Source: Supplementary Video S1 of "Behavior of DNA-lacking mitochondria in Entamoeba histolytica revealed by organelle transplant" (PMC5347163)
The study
The authors work with the anaerobic protozoan parasite Entamoeba histolytica, whose mitosomes are reduced mitochondria without DNA. They isolate mitosomes from a donor strain expressing HA-tagged APSK, inject them into recipient trophozoites by microinjection, and examine the donor organelles in the recipients by immunofluorescence.

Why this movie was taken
It documents the microinjection procedure on live cells. The recipient is a trophozoite expressing the mitosomal protein AS with a Myc tag; the injected material is the APSK-HA mitosome fraction. The view is a single greyscale transmitted-light panel from an inverted microscope; the tags are not visible here, as they were detected only by later staining. The holding pipette is on the left and the injection capillary (tip outer diameter 1.3-2.0 µm) on the right. Cells are in medium on a glass-bottom dish, overlaid with liquid paraffin, at room temperature. Injection used nitrogen pressure, 2 s per injection. The printed clock runs from 0 to about 89.5 s; the frame interval is not stated. Scale bar 100 µm.

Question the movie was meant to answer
How is a single trophozoite handled and injected with this set-up, and how does the cell respond in shape and behaviour?

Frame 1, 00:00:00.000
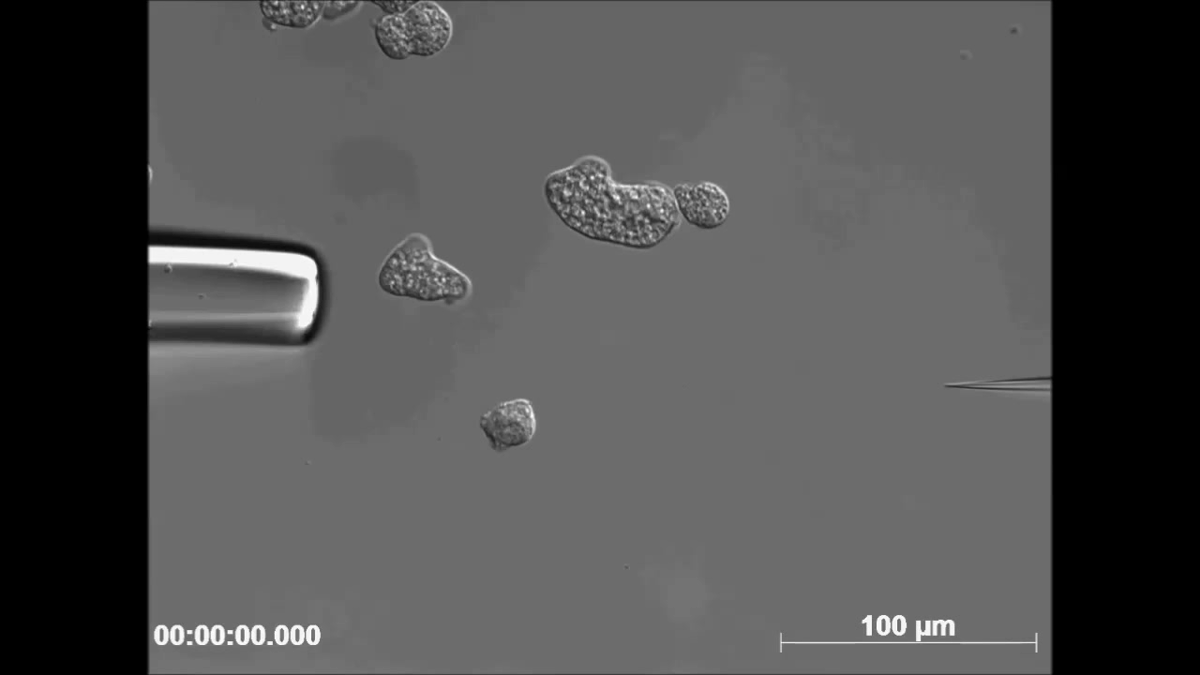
These trophozoites of *Entamoeba histolytica* are the motile, feeding stage of the parasite. Each packs granules and vacuoles into an endoplasm surrounded by clear, actin-rich ectoplasm. In this species, actomyosin contraction is known to raise internal pressure and push out bleb-like pseudopods where membrane and cortex separate, after which granular cytoplasm flows in. The cell nearest the holding pipette, about 35 µm long, is probably in that state: it is angular, with a clear, granule-free cap at one lobe and another clear rim at its narrower end. The largest cell is elongated and bent with a similar lobe, while others are compact and rounder, so motile activity probably differs between cells.

The recipients make Myc-tagged AS (ATP sulfurylase), which works upstream of APSK (APS kinase) in the mitosomes' sulfate-activation pathway. These DNA-less organelles are too small to identify among the granules here, so the donor mitosomes' fate must be read from later staining. What the movie can test is whether a soft, wall-less amoeba can be restrained, pierced and pressure-loaded, and how its cortex responds.

For now nothing has been touched: the holding pipette stands clear of the nearest cell and the injection capillary is far away, making this the unperturbed baseline.

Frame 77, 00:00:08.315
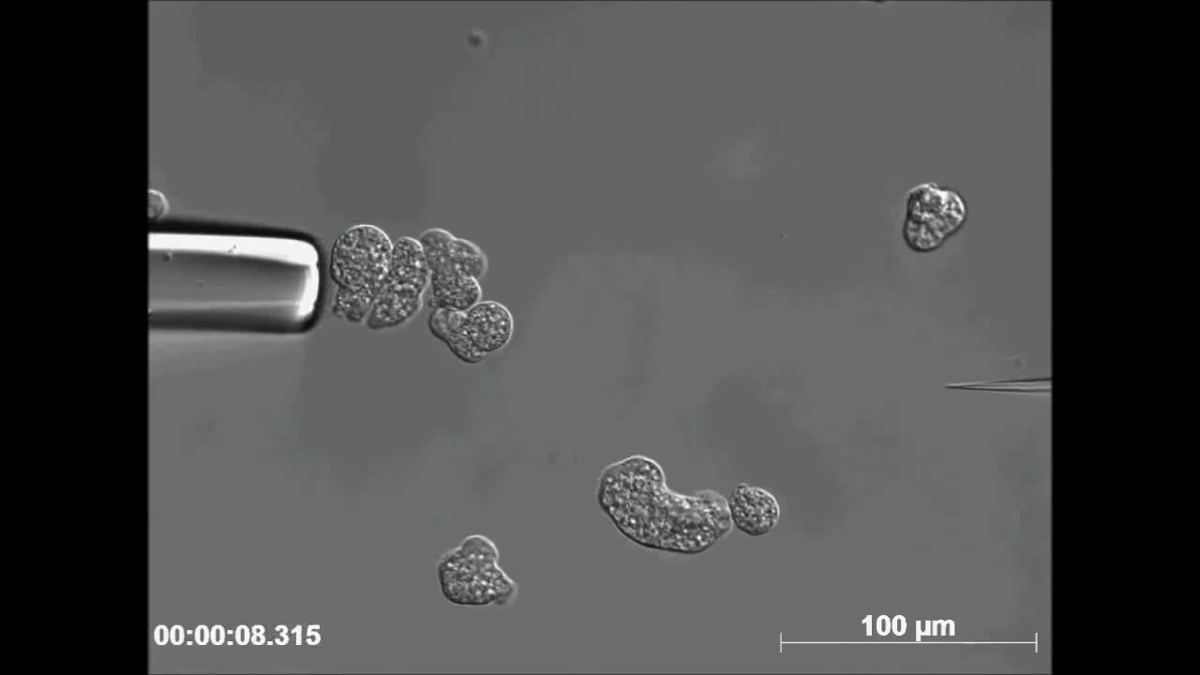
The trophozoites are being carried, not crawling. Within about 2.6 s the cells shift together by roughly 120 µm, far too fast for amoeboid movement, so the operator has probably moved the dish with the cells resting on or adhering to the glass. This brings a cluster of closely apposed cells to the holding pipette. At about 5.7 s the nearest cell meets its mouth, but the cluster then separates again, still intact, so no cell has been secured. Attachment to the glass or to neighbours may resist weak suction, or none was applied.

Meanwhile the cells keep remodelling themselves. The nearest cell shows a clear cap at about 4 s that becomes a rounded, granule-filled lobe by 7 s, supporting bleb expansion followed by endoplasm inflow. The large cell, untouched, bends further as its lobe fills, and the formerly angular cell shortens from about 36 to 30 µm. These changes therefore do not require pipette contact. The injection capillary remains distant.

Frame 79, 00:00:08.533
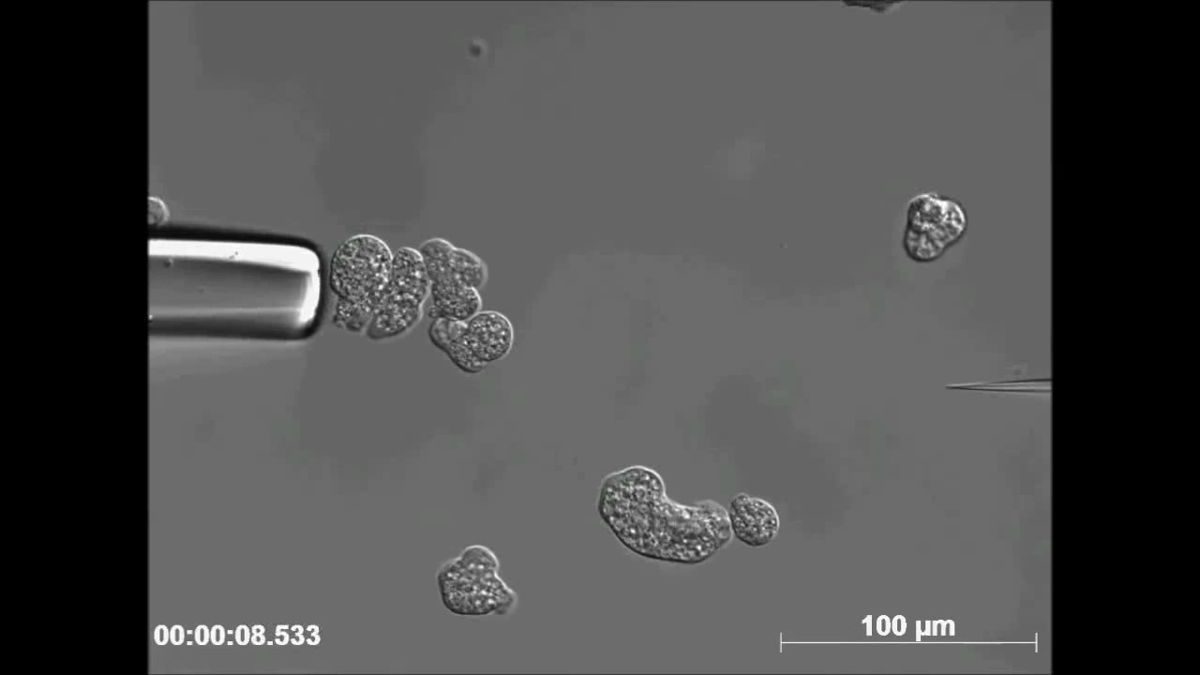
The trophozoites are again being carried passively while their own shapes stay essentially fixed. Every cell, near and far, shifts together by about 4 µm in 0.2 s, close to 20 µm/s, much faster than amoebae crawl. The holding pipette moves the same way by a similar or slightly smaller distance while the injection capillary stays put, so the operator is probably adjusting both dish and pipette to line up the nearest cell.

That cell is still unsecured: a narrow gap separates it from the pipette mouth, and no part of its cortex is drawn inward. It keeps its rounded, granule-filled lobe and irregular narrower end, and the cluster's close contacts persist. The transport therefore neither detaches cells from one another nor provokes an obvious contraction. Bleb growth and endoplasmic flow, seen earlier over a few seconds, would be expected to change little in this short interval, so this stability does not mean that motility has stopped.

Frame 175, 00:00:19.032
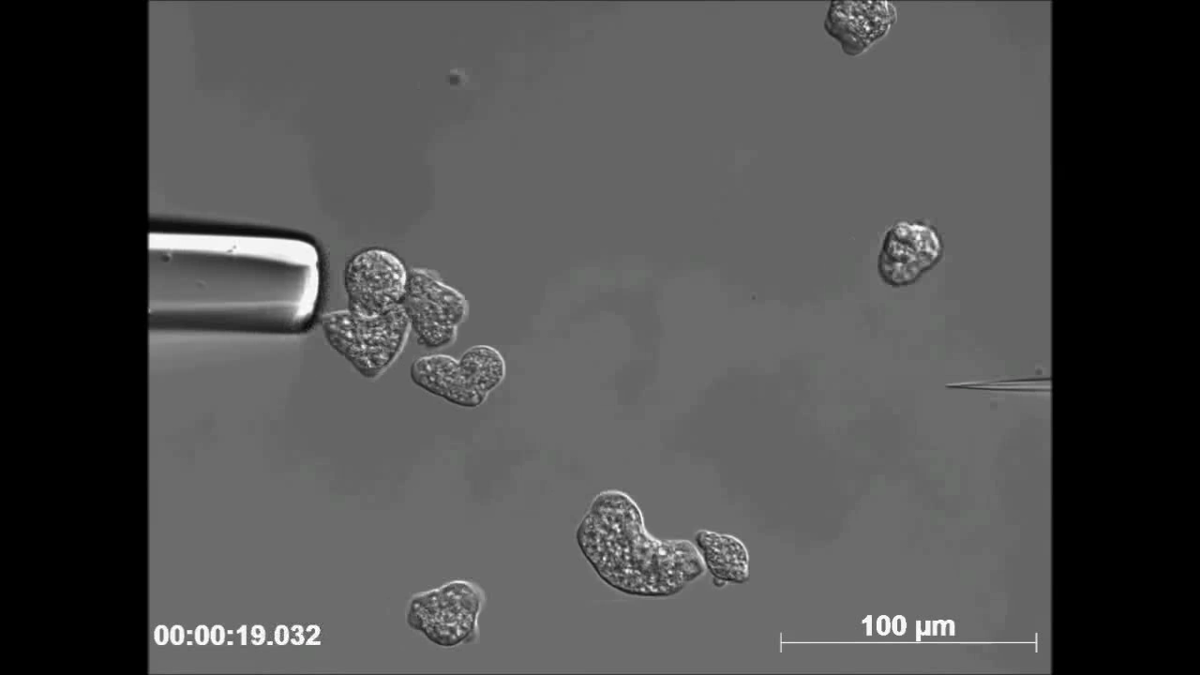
The trophozoites are remodelling their cortices faster than the operator can secure one. The nearest cell flattens against the holding pipette at about 10 to 14 s and is pressed there again near 17 s, but comes free each time with no cortex drawn into the mouth, so any suction is too weak to hold it. Instead of staying flattened, it becomes almost spherical, about 23 µm across, as its irregular narrow end disappears. Cortical tension probably rounds it as the narrow end retracts, although the overlapping neighbour could hide part of it.

That neighbour changes from an oblong to a heart-shaped cell, wedging beside the rounded one and extending a pointed lobe toward the pipette. The outermost cluster cell loses contact and bends, showing that these contacts are not permanent. Far from the pipette, the small cell beside the large one turns angular with a small protrusion, so contact is not needed for such remodelling. Shared displacement of the cells still reflects dish movement. No cell has been pierced.

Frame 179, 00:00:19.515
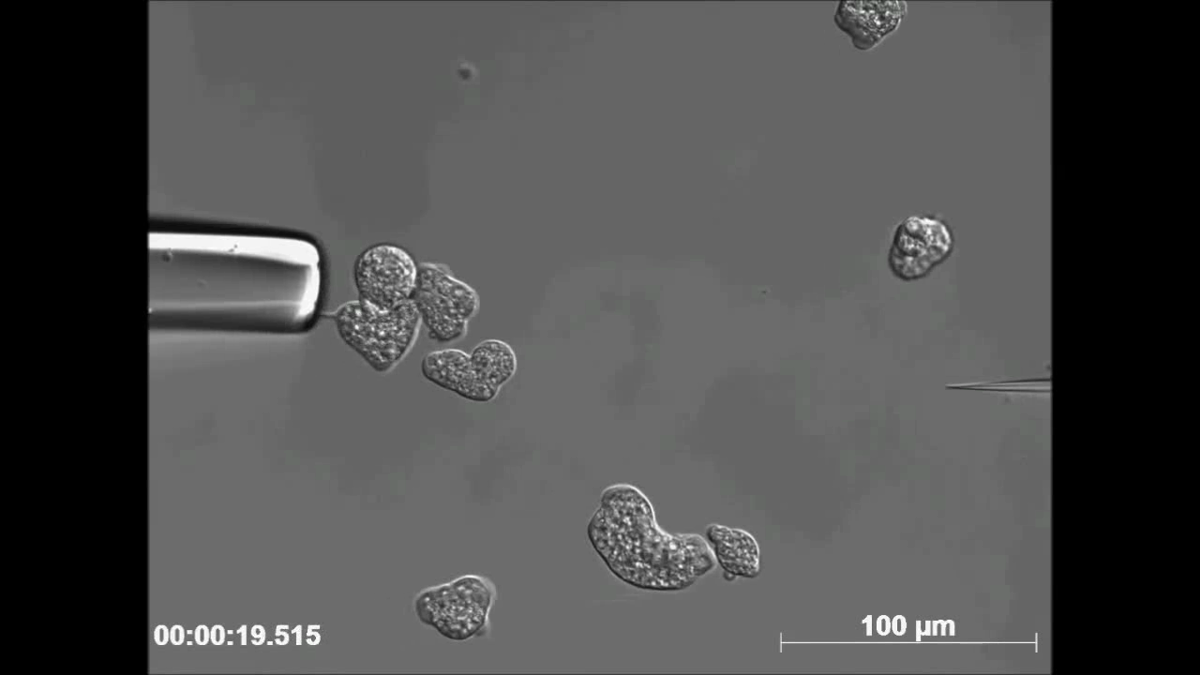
The heart-shaped trophozoite has stuck to the holding pipette, and a thin strand of its surface is being drawn out as the dish carries it away. All the cells move together by about 5 µm, nearly all of it in the first 0.24 s, while the pipette stays still, yet this cell remains joined to the pipette's lower rim by a granule-free thread that lengthens to about 7 µm and then holds that length when the dish stops. Growth at close to 20 µm/s is too fast for an actin-driven protrusion, so this is probably a membrane tether, with plasma membrane pulled off the cortex at a small adhesion and supplied by lipid flow or surface folds. Weak suction on that spot could also contribute.

The pointed lobe I described as extending toward the pipette was therefore probably pulled, at least in part. As the tether lengthens, its base becomes blunter while the cell body keeps its shape, so the cortex holds and only local membrane yields. The spherical neighbour slides away freely, and the tether is not yet a secure hold.

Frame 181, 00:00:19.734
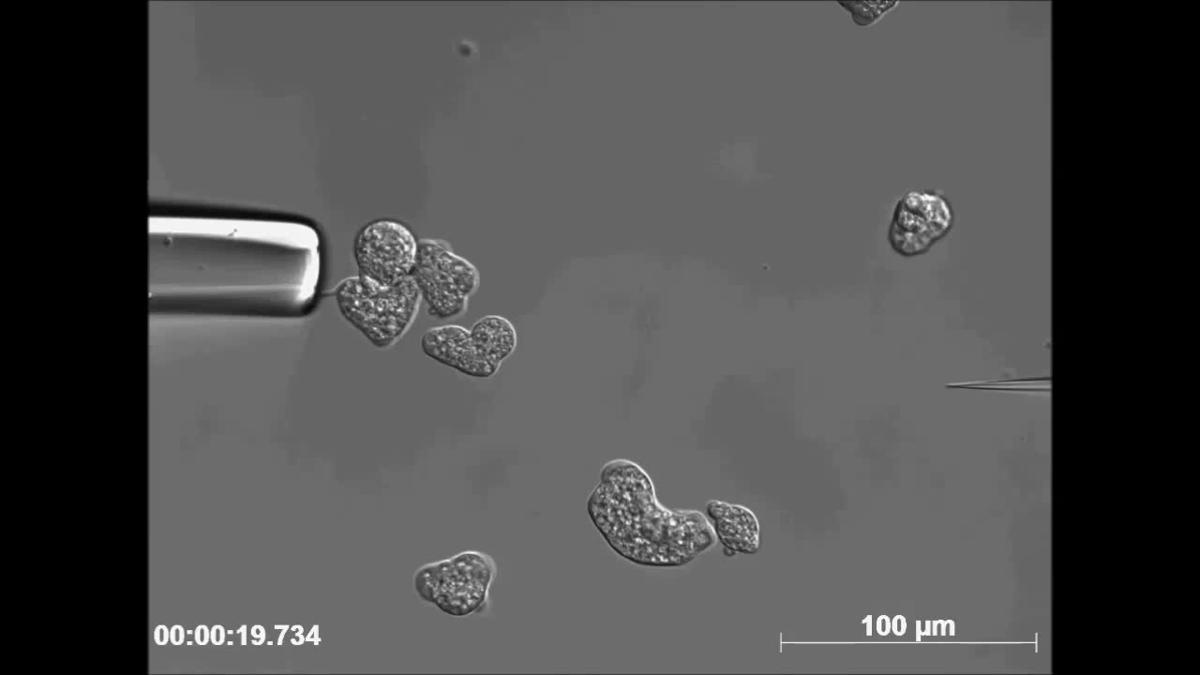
The heart-shaped trophozoite keeps its thread to the holding pipette without lengthening it. All the cells, tethered or not, shift together by about 9 µm in 0.22 s (roughly 40 µm/s), so dish movement carries them and the thread is not towing its cell. This time the pipette moves in the same direction, only about 2 to 3 µm less and mainly sideways to the thread, so the gap along the thread barely opens. The thread stays near 7 µm and tilts slightly; its attachment may also have slid a little along the rim.

Lengthening when pulled, then holding steady when the gap stops widening, fits a passive membrane tether better than an actively growing protrusion, although 0.2 s is too short to exclude an actin-containing filament. The cell body, its spherical neighbour and their contact are essentially unchanged, so the cortex resists this small load. No cortex enters the mouth, and nothing has been injected.

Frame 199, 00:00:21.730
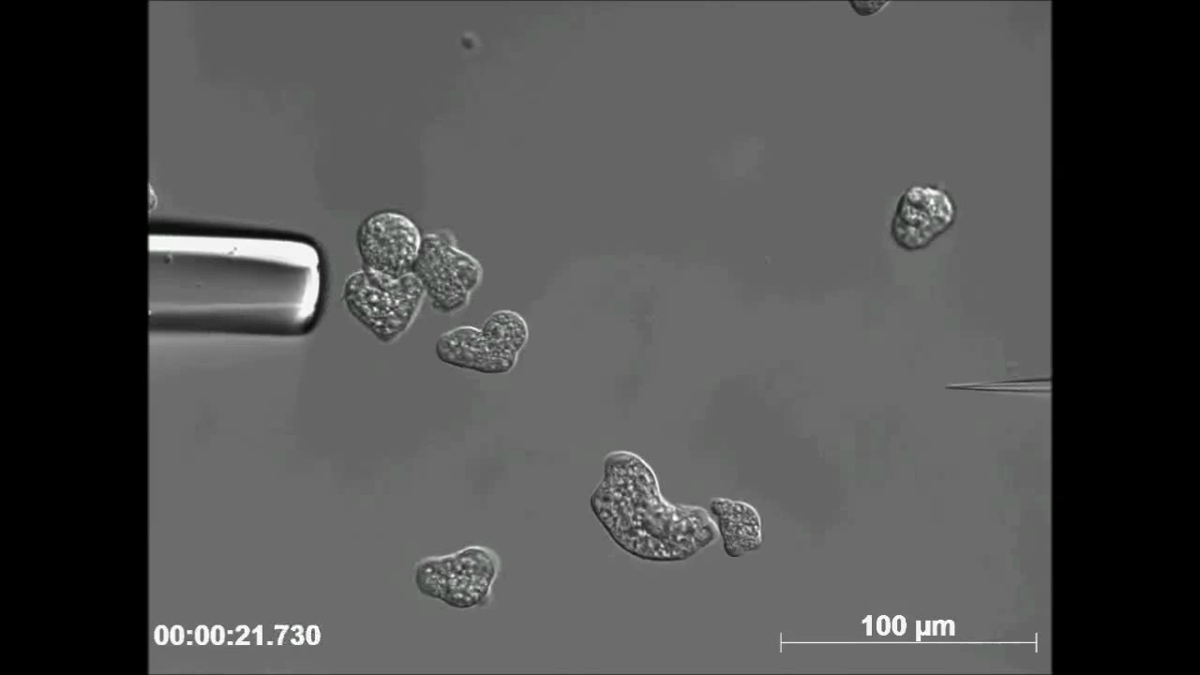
The heart-shaped trophozoite has lost its visible thread to the holding pipette. The thread shortens as shared movement closes the gap, the cell briefly touches the rim at about 20.6 s, and it then comes away with a clear gap of roughly 9 µm and no thread. Only a small nub remains at the former attachment side. The tether was probably taken back into the surface as it slackened, with the adhesion then failing, although a thinner or out-of-focus strand cannot be excluded. A second contact without a new tether suggests that adhesion to glass is patchy and weak. The body stays intact and heart-shaped, so the cortex was not damaged.

Untouched cells keep remodelling: the large cell's clear cap shrinks as granular endoplasm reaches the lobe, and its small neighbour loses a bleb and turns blocky. The outermost cluster cell, meanwhile, shifts about 4 µm further from its neighbours, by crawling or local flow. None is held or injected.

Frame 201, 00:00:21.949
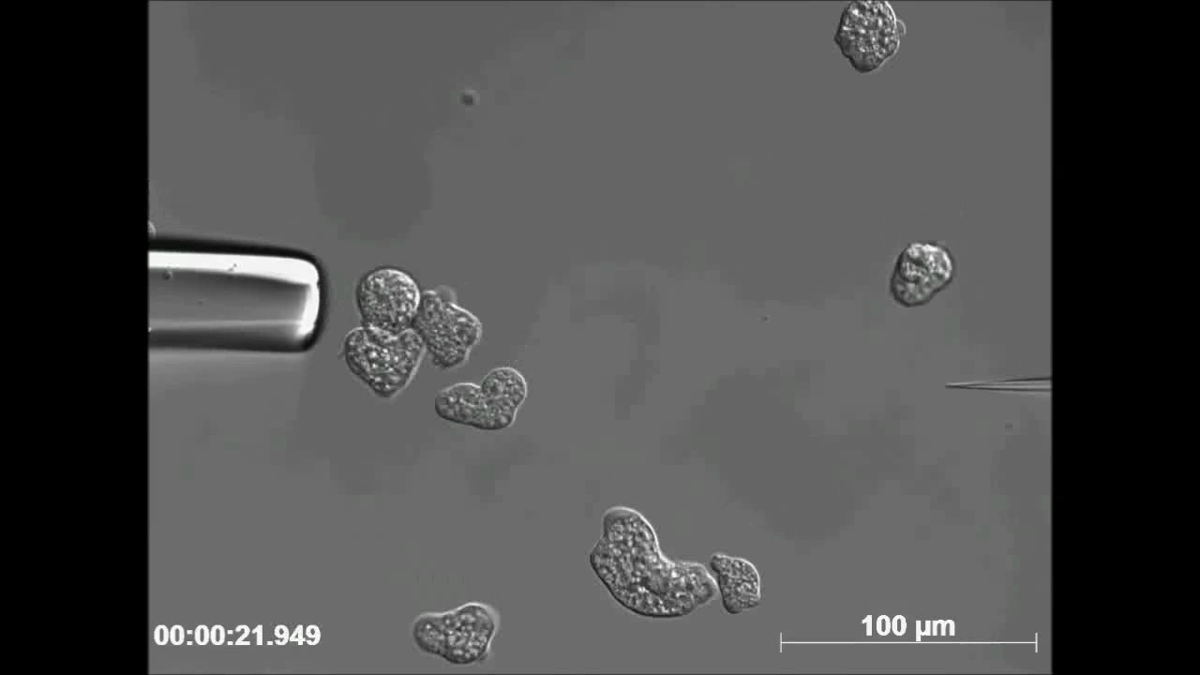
The heart-shaped trophozoite now appears to be free of the holding pipette. The cells are carried together by about 22 µm in 0.22 s (roughly 100 µm/s), again by dish movement, while the pipette follows by only about 7 µm. The cell's attachment side therefore slides about 15 µm relative to the glass, yet no strand is drawn out. The short nub where the thread was attached stays about the same length and is not pulled toward the rim. This makes the unseen residual strand I left open less likely; the nub is probably membrane not yet reabsorbed.

The three clustered cells keep their contacts and outlines, as does the large cell with its small neighbour, so this faster transport neither pulls them apart nor triggers visible contraction. A further trophozoite carried fully into view has a small, clear bulge at its edge, probably a bleb without granular endoplasm, formed without pipette contact. No cell is held or injected.

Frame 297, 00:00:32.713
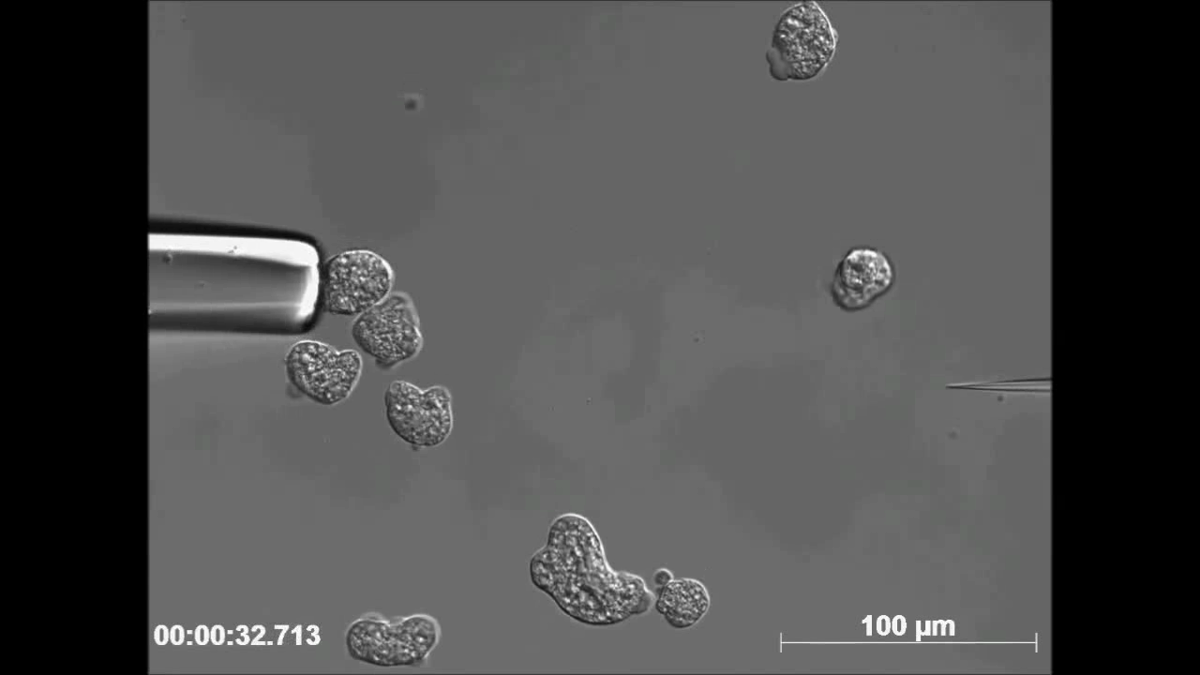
The formerly spherical trophozoite now stays with the holding pipette, the first convincing hold, and it blebs while pressed there. It meets the mouth by about 23 s. From 24.7 s its membrane lifts off the side away from the glass as a clear crescent about 4 µm deep, with the bright edge of the old cortex still visible beneath. Granules fill the space by about 26.4 s and the boundary disappears. This is the bleb cycle inferred for free cells, in which pressure separates membrane from cortex and endoplasm follows once the old cortex disperses. Compression against the glass may have raised the pressure, but untouched cells bleb too.

By 29.1 s the cell is a dome; by 30.9 s its neighbours have been carried about 26 µm away with the dish while it remains at the mouth. Suction has probably overcome its grip on the dish, although adhesion could contribute since no tongue of cortex is visible inside. It lengthens from roughly 24 to 28 µm along the pipette axis but stays intact.

The heart-shaped cell separates by 25.5 s, whereas the other neighbour still touches the held cell. Unheld cells keep remodelling: the outermost cluster cell shortens and becomes bilobed, the uppermost grows a clear bleb, and the large cell's small neighbour rounds up beside a small spherical bud. Nothing has been injected.

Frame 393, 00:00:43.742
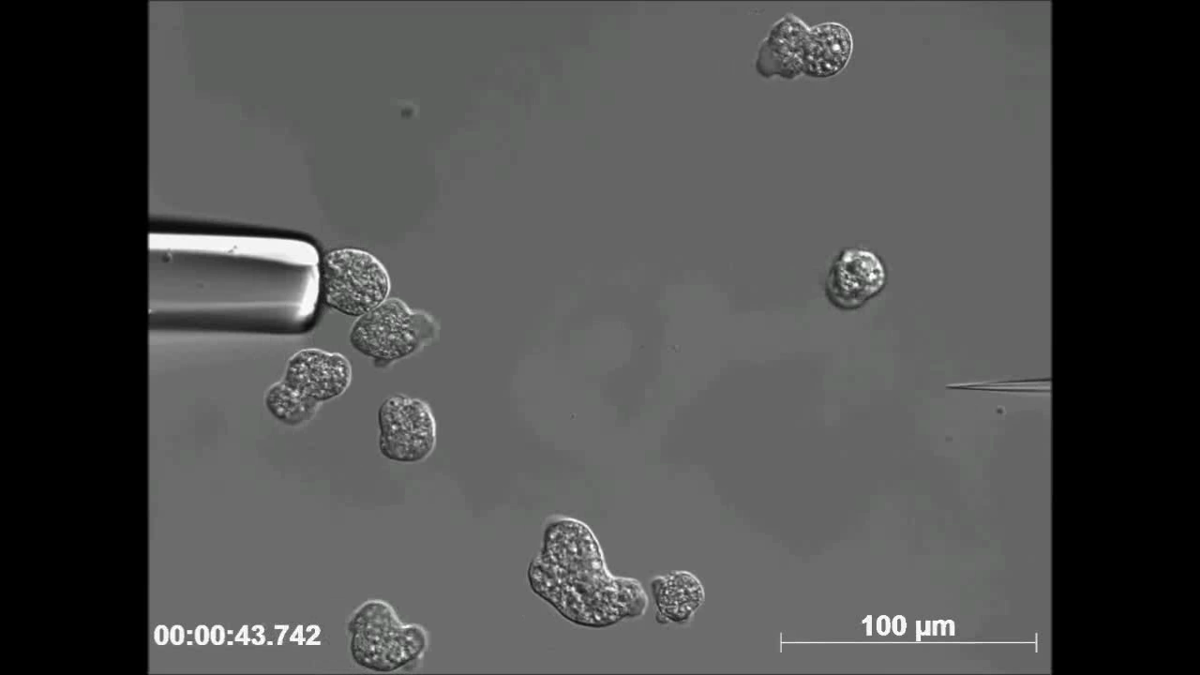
The held trophozoite is being worked loose from the dish and yields without breaking. Between about 36 and 43 s the dish moves to and fro along the pipette axis several times, by roughly 10 to 25 µm each way. Each approach presses the cell into a dome against the stationary mouth; each return draws it back to an oval with a narrower foot, still attached. Its cortex therefore deforms and recovers within about a second, and repeated pressing probably helps break its adhesions to the glass. Earlier, near 34 s, a 16 µm sideways shift drags it only about 8 µm along the mouth, so the pipette holds it but some grip on the dish remains. No cortex visibly enters the pipette, and nothing is injected.

Unheld cells show bleb-driven motility clearly. The heart-shaped cell pushes out a small bud that swells into a granular lobe. The uppermost cell's small bud starts to swell near 38.6 s, takes in granules almost at once and becomes a lobe nearly as large as its shrinking body within about 6 s. This dumbbell shape is probably endoplasm streaming through a narrow neck, too fast for division. The held cell's neighbour grows a still-clear bleb. The small bud beside the large cell's companion becomes a blunt, granular knob, probably merging back, while the held cell shows no obvious bleb.

